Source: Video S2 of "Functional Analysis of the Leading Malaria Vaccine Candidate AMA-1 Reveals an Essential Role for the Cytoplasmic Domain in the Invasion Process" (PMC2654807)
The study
The authors examine what AMA-1, a transmembrane protein of the merozoite (the form of Plasmodium falciparum that invades red blood cells), does in invasion. They use live video microscopy with and without R1, a peptide that binds AMA-1, as well as tagged and mutated AMA-1 expressed in cultured parasites.

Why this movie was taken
It is understood to be the recording without R1, a reference for the R1 movies; its caption mentions no peptide. It shows cultured blood-stage parasites, including a schizont (the stage containing merozoites), among human erythrocytes. The exact parasite line is not stated for this movie (the study uses 3D7 and lines derived from it). Single greyscale transmitted-light view, with no fluorescent marker; the contrast method is not stated. Cells were in a glass-bottom dish at 37°C and 5% CO2. 1 frame per second; printed clock from 0 to 149 sec; many file frames are repeats. No scale bar is given.

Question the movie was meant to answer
Without the peptide, what do the parasites and the erythrocytes around them do over time, and does any erythrocyte become infected?

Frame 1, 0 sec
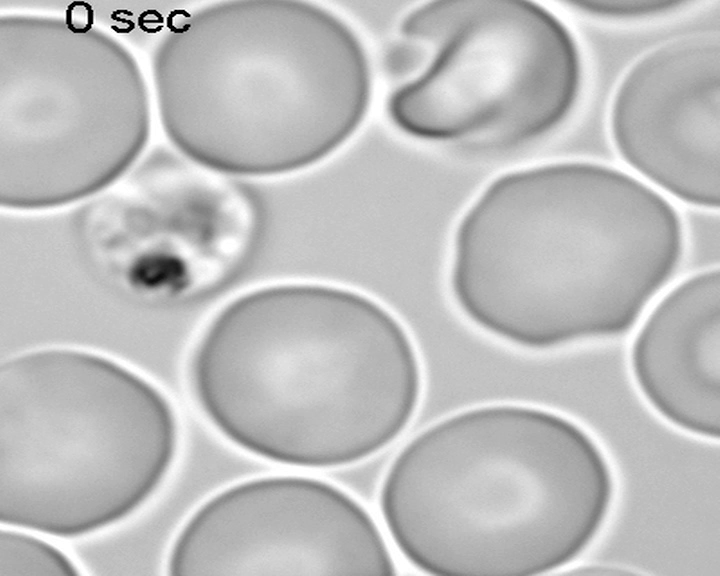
The schizont here is an erythrocyte that the parasite has consumed and filled with daughter merozoites. It still appears intact: a rounded, mottled body with a faint outer rim, the mottling probably being packed merozoites, and its dense clump is hemozoin, the crystallised heme left from digested haemoglobin. Its pale interior fits a host cell that has lost most of its haemoglobin, whereas the surrounding erythrocytes remain evenly grey, and most are smooth discs.

From other work, egress ruptures the vacuole and host membranes and scatters merozoites within about a second. Each stays invasive for only minutes. A merozoite attaches, often making the erythrocyte buckle, turns its apical end to the membrane, and forms a moving junction that its actin-myosin motor drives inward. AMA-1, secreted from micronemes onto the merozoite surface, is thought to bind the RON complex at that junction; R1 binds AMA-1 and blocks invasion. Without peptide, this recording should show the normal sequence.

No invasion is evident yet, and the central erythrocyte next to the schizont is smooth and unparasitised. One distant erythrocyte is already deeply folded beside a small round body. That could be a merozoite from an earlier release, but a pre-existing misshapen cell with debris is equally possible.

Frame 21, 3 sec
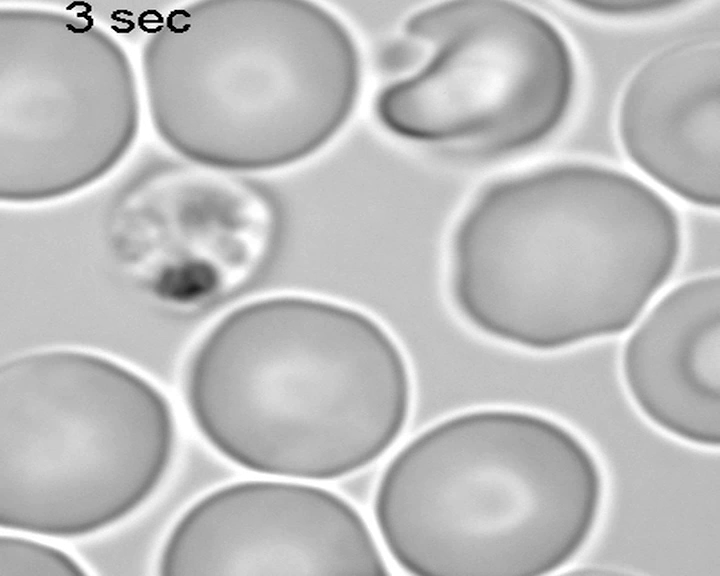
The schizont is still holding its merozoites inside an intact envelope, so egress has not begun. Its faint rim remains continuous and its overall size is about the same, with no clear swelling and no merozoite outside it. The contents do look rearranged: small rounded units, probably individual merozoites, stand out better beside the hemozoin, and the hemozoin itself has become softer and less dense-looking. The cell is probably rolling or tilting, since it also slides toward the central erythrocyte while its neighbours drift slightly the other way; a small focus change could contribute. Loosening of the merozoites as the vacuole membrane fails, known from other work to come just before egress, is possible, but these frames cannot show it.

The adjacent erythrocytes remain smooth and uninfected. The folded erythrocyte keeps its shape, with the small body still in its notch, which suggests a stable deformity more than the brief buckling of a fresh merozoite attack, although three seconds is too short to settle that.

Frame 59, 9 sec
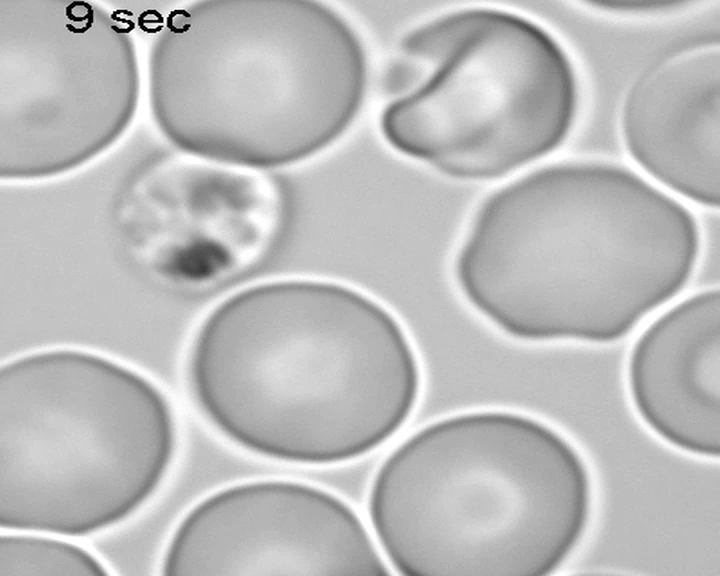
The schizont still holds its merozoites behind a continuous envelope at 9 seconds, with no release and no marked swelling. Its contents keep changing: rounded units, probably merozoites, sharpen and fade at its edges while the hemozoin broadens and then becomes compact again. Because these shifts reverse, slow rocking of the whole cell or small focus changes explain them better than a committed step toward egress, though merozoites loosening inside remains possible.

The new event is mechanical. The erythrocyte touching the schizont on the side away from the hemozoin flattens where they meet, and by 8 to 9 seconds a shallow dent with a dark crescent lies at the contact. An erythrocyte's thin spectrin-supported membrane bends easily, so the stiffer schizont is probably pressing into it or slipping partly under it. With no free merozoite there, this is not an invasion attempt.

The folded erythrocyte keeps both its notch and small body, though its fold shifts slightly, so its cause remains unresolved.

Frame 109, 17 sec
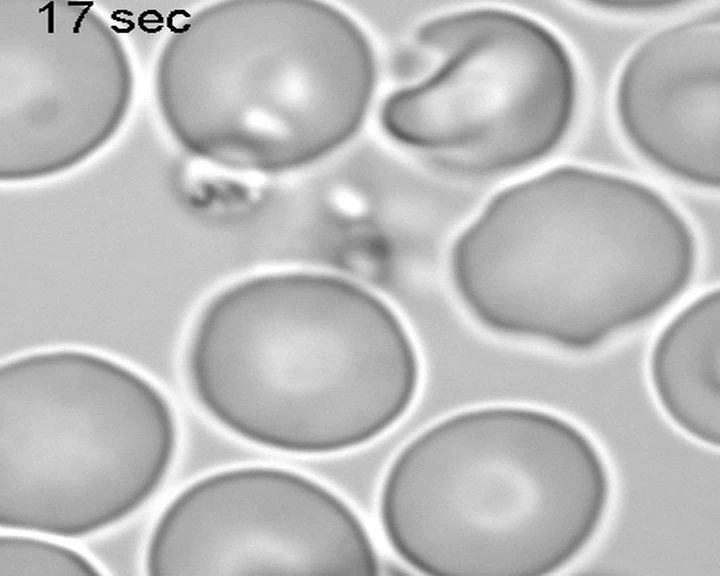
The schizont has ruptured and released its merozoites. Its envelope still holds at 14 seconds, when discrete rounded units stand out inside and the hemozoin looks looser; one second later it is gone, two bright oval bodies, probably merozoites, already overlie the neighbouring erythrocyte, and by 16 seconds others lie several micrometres away. Such abrupt dispersal fits pressure and membrane tension released when the vacuole and host membranes fail, after proteases have weakened them in other work. The small remnant against the neighbouring erythrocyte keeps dark hemozoin, so it is probably the residual body with membrane scraps, perhaps with trapped merozoites. A second, blurred clump farther off could be merozoites still stuck together.

The two bodies overlying that erythrocyte are probably above or below it: they arrived within one second, too fast for entry, which takes many seconds elsewhere. No fresh buckling is clear; the contact dent had relaxed and returned before rupture. Egress so soon makes merozoite loosening a likelier contributor to the earlier internal shifts than I allowed.

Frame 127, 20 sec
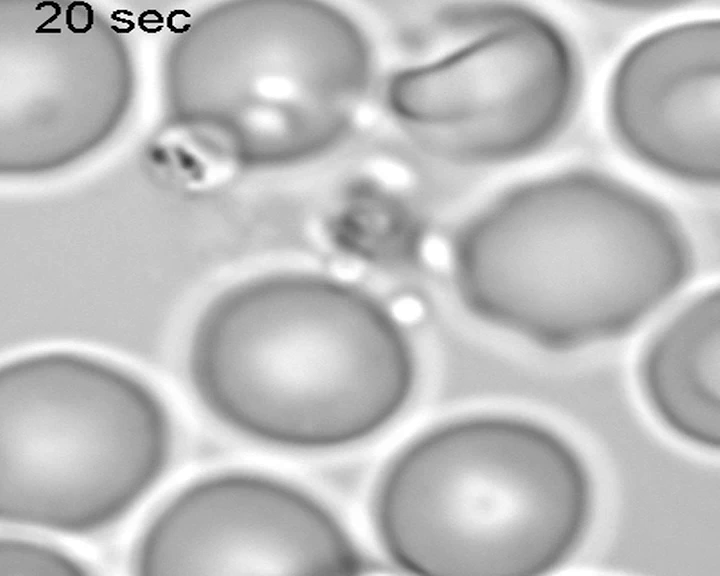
The released merozoites are now spreading among the erythrocytes and making brief first contacts, but none is visibly entering. At 19 seconds one small bright body overlaps the margin of the smooth central erythrocyte, with slight edge distortion; by 20 seconds that margin is smooth and the bright bodies lie just outside it. Such a touch fits weak, reversible adhesion, or simple passage above or below the cell. Another body now abuts the scalloped erythrocyte, whose contour was already irregular, so that shape is no evidence of attack.

The residual body has slid over the edge of its neighbour and back out, its hemozoin compact beside a pale rounded compartment, and the erythrocyte bends around it: probably passive pressing. The second clump has come into better view as a granular mass with bright bodies around it, supporting merozoites still held together, perhaps by membrane. Their second-to-second shifts could be drift or residual flow as much as motility, and a focus change at 20 seconds blurs contact details.

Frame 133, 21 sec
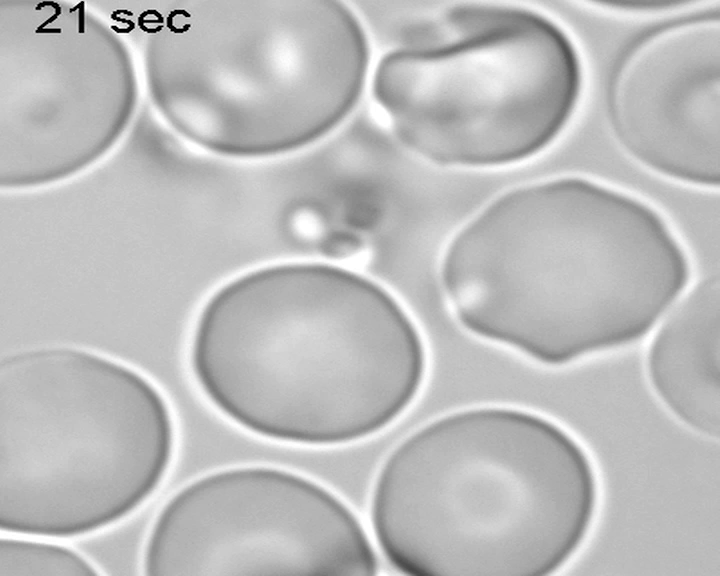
The merozoites are spreading out of the second clump and meeting several erythrocytes at once, but none is seen entering. The granular mass seen a second ago is now a faint dark patch, a small rounded body and a bright one. Merozoites may be coming free of it, although a clear focus shift could hide part of the clump.

One bright body now overlaps the margin of the scalloped erythrocyte, another sits against the folded erythrocyte, and a third is wedged at the smooth central cell's edge, whose outline stays nearly undisturbed. These fit initial, low-affinity contact, but a body lying above or below the cell would look the same.

The folded erythrocyte has become mottled with an uneven lower border. Merozoite contact could be flexing its membrane, but the refocus alone might reveal existing folds. The erythrocyte beside the residual body has a smooth contour again, probably elastic recovery as that remnant shifted above or below it; its hemozoin is now only a blur.

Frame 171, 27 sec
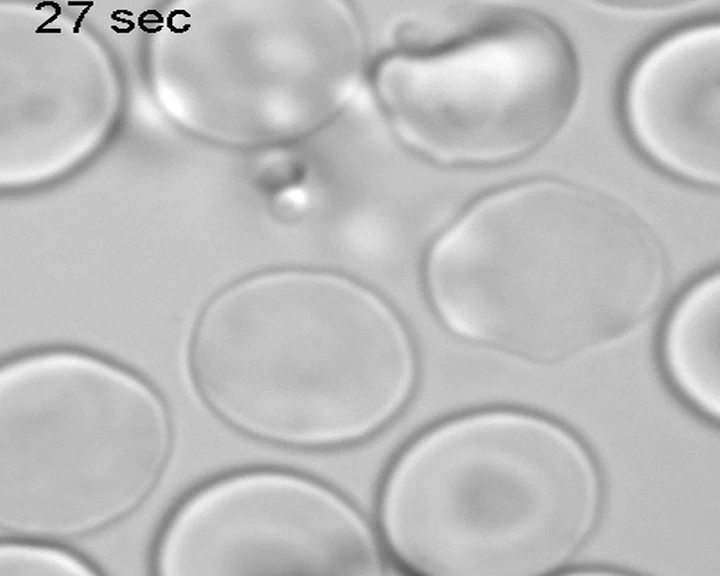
The merozoites are sampling erythrocytes and letting go, and none is clearly entering. Two bright bodies rested against the central erythrocyte's edge at 22 seconds. By 23 to 24 seconds the group had pulled away, leaving that cell smooth, which supports weak, reversible contact. Small oval bodies then crossed the gap and by 26 seconds one abutted the erythrocyte beside the residual body, which already has several bright bodies over it. Drift, tethering to each other or motility could explain this move. The margin bends slightly there, but the simultaneous focus change makes true buckling uncertain.

The bodies over that erythrocyte shift but have stayed with it for about ten seconds, so some are probably adhering to its upper or lower surface rather than merely passing. On the scalloped erythrocyte, one moves inward from the margin by 23 seconds, then blurs. Sliding across the surface fits better than entry, given the speed and the lack of any visible junction. Defocus alone could make its scallops look smoother by 27 seconds.

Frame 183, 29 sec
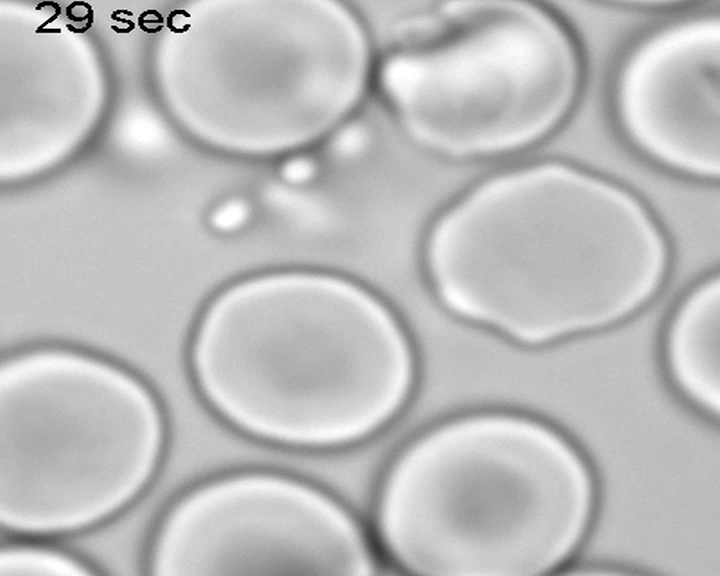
The merozoites are still exploring erythrocyte surfaces without a visible entry. Two oval bodies below the erythrocyte beside the residual body pivot around each other by 28 seconds. At 29 seconds one lies at that cell's edge and another sits a micrometre or two farther out, as if the pair has separated. Loose adhesion between sisters giving way would fit, with drift or motility moving them, although identities are uncertain across the focus change. The erythrocyte's margin is smooth at the contact, so neither strong buckling nor a junction is evident.

The bodies over that cell have mostly faded within a second, which suits surface merozoites going out of focus and is too abrupt for invasion.

The scalloped erythrocyte's bumps are sharp again, so its apparent smoothing was defocus. The folded erythrocyte's mottling has likewise returned with the focus, which weakens my earlier suggestion that contact was flexing it; a bright body at its edge may still be a touching merozoite.

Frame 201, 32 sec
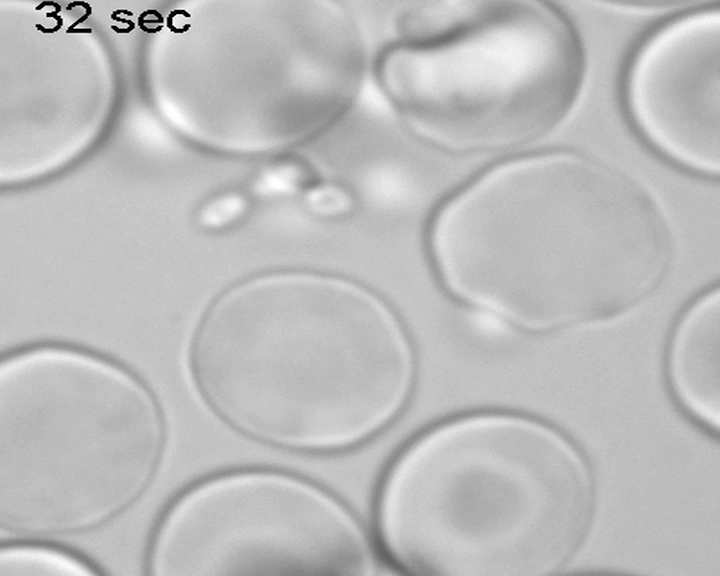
The merozoites below the erythrocyte beside the residual body are behaving as a loosely associated group, and none is entering a cell. At 30 seconds three oval bodies line up in a chain, with the innermost just clear of the erythrocyte's margin. By 31 seconds the chain has swung back toward the cell, and a fourth body has sharpened beside it. They change angle but stay together, so the separation I suggested at 29 seconds was probably not a real parting of sisters. At 31 seconds a faint pale oval lies between the chain and the fourth body, and at 32 a dark arched rim marks the same place, most likely another merozoite lying slightly out of focus. Weak adhesion between sisters would let drift or one member's motility move the rest, but no physical tether can be seen.

The erythrocyte's margin stays smooth, without buckling. Another bright body sits in the gap beside the folded erythrocyte, and one appears just outside the scalloped cell's edge at 31 to 32 seconds: contact at most. The central erythrocyte remains undisturbed and uninfected; its fainter rim is defocus.

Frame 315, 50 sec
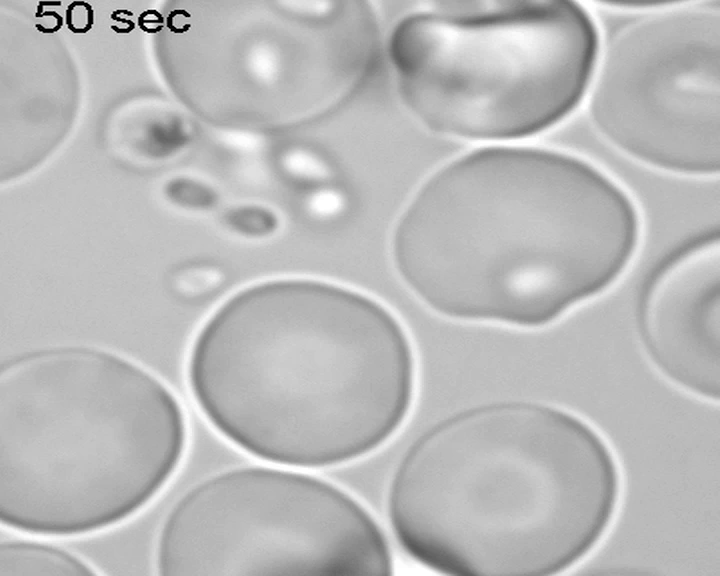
One merozoite now appears to be working across the scalloped erythrocyte, but none is visibly entering a cell. A faint spot lies over that erythrocyte at 40 seconds, becomes a sharp body by 44, travels a few micrometres toward the lower margin by 47, then moves much less by 50. Surface gliding that slows as adhesion strengthens would fit, but so would drift above or below the cell. The nearby margin bulges more at 50 seconds, possibly from merozoite pulling, although a bump was there before the body came near.

In the gap, merozoites still pivot in end-to-end pairs, supporting tethering, while others move separately; one nears the smooth, uninfected central erythrocyte without touching it. Bodies over the erythrocyte beside the residual body keep shifting, so firm attachment there is unproven.

The residual body has come into focus as a rounded, pale compartment retaining hemozoin, suggesting a membrane still encloses this waste after egress.

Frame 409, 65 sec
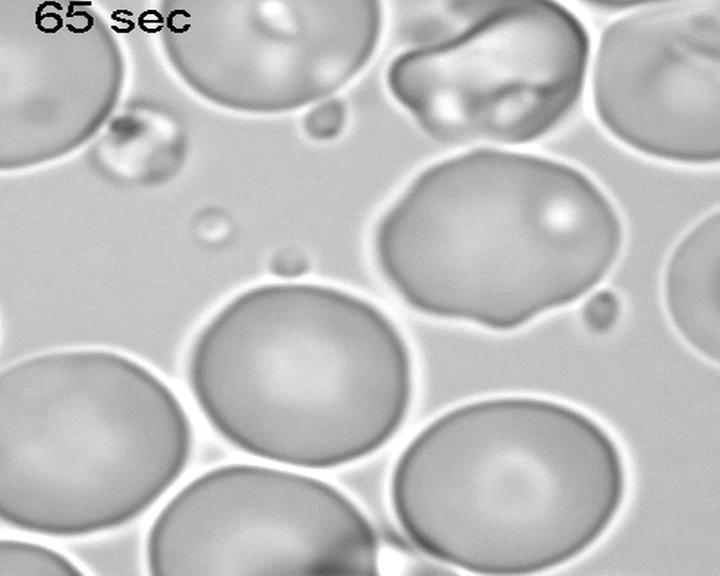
One merozoite has now held on to the scalloped erythrocyte and turned its end toward it, the first contact here that lasts. Of two bodies over that cell at 54 seconds, one reaches the lower margin by 55, slips just over the edge at 56 and then stays at the same stretch of membrane. At 63 seconds it lies lengthwise along the margin; by 64 to 65 it stands end-on with a narrow pole against the cell. The host does not visibly buckle. This fits reorientation of the apical end, where micronemes and rhoptries discharge, although the apex is unmarked. The other body keeps shifting across the same cell, as in weak contact. The bulge persists with no merozoite beside it, so my suggestion that pulling enlarged it looks wrong.

In the gap, the cluster at 57 seconds is a loose string at 62 and largely dispersed by 65, with one body against the smooth central erythrocyte. The folded erythrocyte changes most: bright bodies reach its edge by 60 seconds, its fold deepens by 62, and two lie over it at 65. Merozoite-induced buckling is plausible, but it could be rolling. The residual body now touches a different erythrocyte, its hemozoin grains apparently loose in an enclosed compartment.

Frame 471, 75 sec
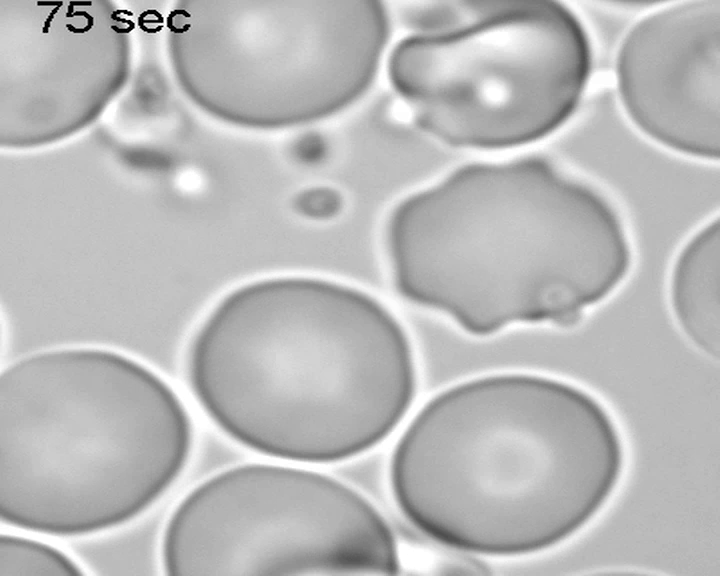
The merozoite that settled on the scalloped erythrocyte now appears to invade it, the first convincing entry in this recording. Still end-on at 66 to 68 seconds, after some 13 seconds at one site, it meets the membrane with its narrower end at 69. From 70 a rounded part grows inside as the outer part shrinks, until by 75 a pale-rimmed body lies mostly within the outline and a small cap remains outside. Smooth one-way progress at one site fits actin-myosin pulling through a moving junction while a vacuole forms. Contact times of 9 to 13 seconds before entry were found elsewhere (PMC4344246). Neither the junction nor AMA-1 is visible. The margin dents only locally, with no strong buckling, but its scallops sharpen from 69 to 70 seconds, possibly an early host response.

On the folded erythrocyte, one body shifts to the edge facing the next erythrocyte and leaves by 74 to 75, while another bright spot settles over the cell from 72. It could be attached above, below or inside. Another merozoite leaves the central erythrocyte, nears the invaded cell's opposite side and withdraws by 72 to 73, so contact there did not become entry.

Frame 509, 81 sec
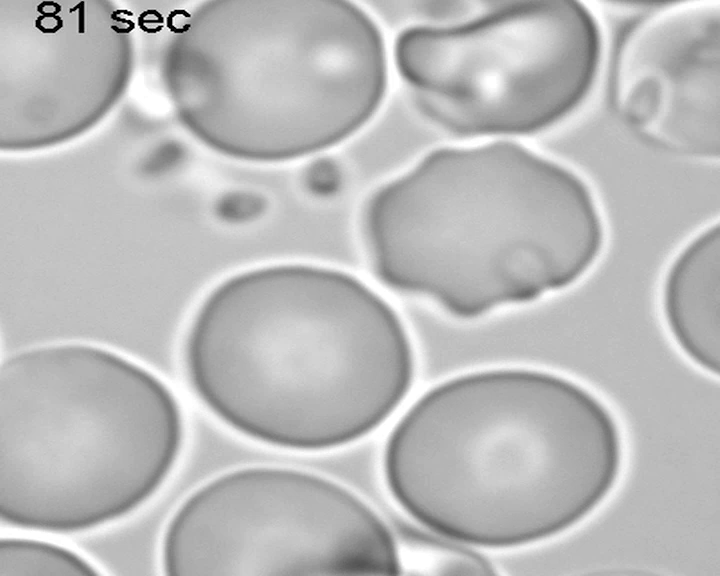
The first merozoite has now apparently finished entering the scalloped erythrocyte. The external cap shrinks away by about 78 seconds, and at 81 a pale-rimmed round body lies just inside a small pucker in the margin. It keeps its place as the host cell drifts, which makes entry more convincing than surface sliding. The rim probably reflects the parasite and its new vacuole, while the pucker may mark where the membrane is sealing; neither sealing nor the junction is resolved.

A second attack begins on the erythrocyte beyond the folded one. A merozoite reaches its smooth margin by 77 to 78 seconds, and by 80 the cell has creased sharply, with an oval body at its indented edge at 81. This is the clearest buckling so far, fitting strong adhesion and motor-driven pulling before entry, although the cell could also be tipping.

Near the residual body, one merozoite stays by the erythrocyte's edge while its partner moves off. The residual body overlaps that erythrocyte again as the cell drifts onto it, with no sign of entry there.

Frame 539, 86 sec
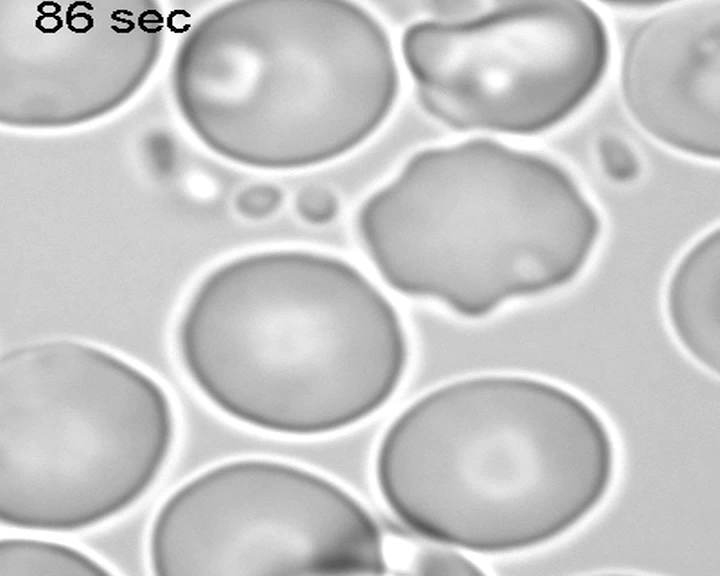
The merozoite attacking the erythrocyte beyond the folded one has let go, so the second attack has not become an invasion. By 82 seconds it lies at the outer edge, by 83 it hangs just outside, and at 86 it is clearly separate. The host's crease relaxes to a smooth curve, as expected when pulling stops and the spectrin skeleton recoils. This supports contact-induced deformation over tipping, without showing that the parasite committed to a junction.

In the invaded erythrocyte, the presumed parasite stays just inside the margin while the pucker beside it smooths. Membrane recovery after entry would fit, although its rim is less sharp from defocus. The scallops persist.

In the gap, one merozoite lies along an erythrocyte's edge at 84 seconds, then leaves without denting it; by 86 it sits beside another, touching neither the smooth central cell nor the invaded one. The curved pale structure now farther over the upper erythrocyte is probably the residual body sliding above or below it, rather than a parasite entering.

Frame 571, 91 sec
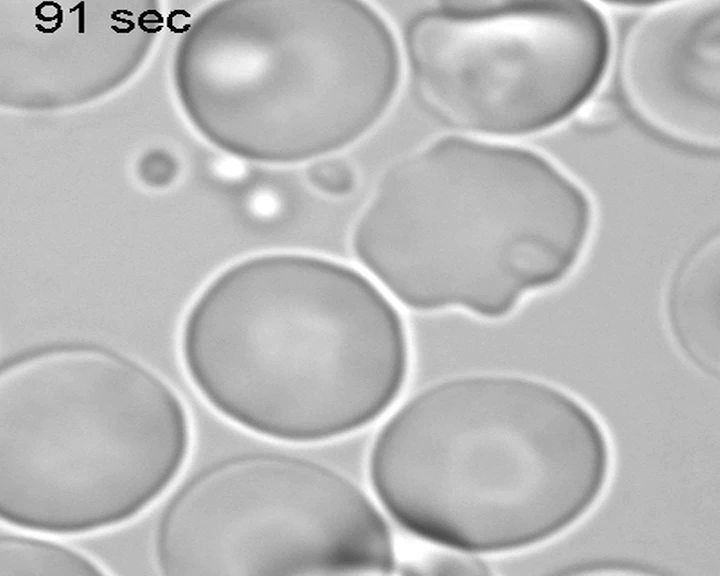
The merozoites in the gap make another round of brief contacts, and none enters. By 87 seconds the small group has swung up to the erythrocyte beside the residual body. One bright merozoite stays at its margin and appears to straddle it at 90, but by 91 it is just outside again and the membrane is smooth. That reversal fits weak adhesion or a body passing above or below the edge, not a committed junction. The group's joint move could reflect loose tethering, drift or motility.

The merozoite that let go in the second attack drifts back, lodging between that erythrocyte and the folded one by 89 to 90 seconds. No new buckling is clear, although defocus blurs the contact.

The presumed intracellular parasite keeps its place as its host shifts, and by 91 seconds its oval outline is sharper, further supporting completed entry. The host margin beside it is more notched, perhaps continuing echinocytosis; uneven focus limits this reading.

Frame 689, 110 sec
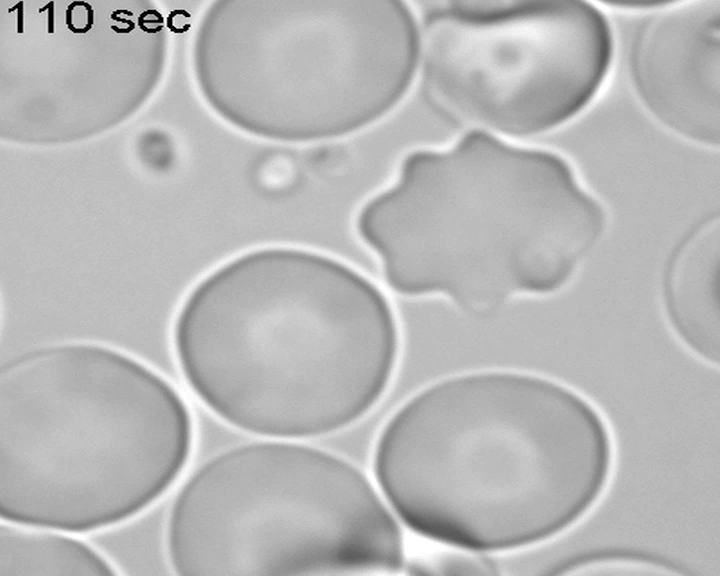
The invaded erythrocyte is now turning into an echinocyte. Its shallow scallops become evenly spaced by about 100 seconds, deepen measurably from about 105 and are short blunt spicules by 110, roughly half a minute after the parasite went in. Onset averaged 31 to 38 seconds elsewhere (PMC4344246). Smooth neighbours in the same medium stay round, so the trigger is probably this parasite's attack. Entry itself need not be the cause: with R1, merozoites that cannot enter still induce echinocytosis, which points to rhoptry discharge (PMC4344246). Calcium-driven potassium and water loss has been proposed, but blocking that potassium channel did not prevent it in one study (PMC8206130). The cell was irregular beforehand, so the attack may have amplified an existing tendency. The parasite stays in place, fainter at 110, probably from defocus.

The free merozoites still enter nothing. One reaches the central erythrocyte by 97 seconds and leaves by 100; two pair below the upper erythrocyte at 106. That erythrocyte looks clean by 103, supporting an overlying residual body rather than entry. The spot on the folded erythrocyte turns from bright to dark around 91 seconds as focus shifts, and a rounded spot then keeps its place, so an attached or internal merozoite or a dimple is possible.

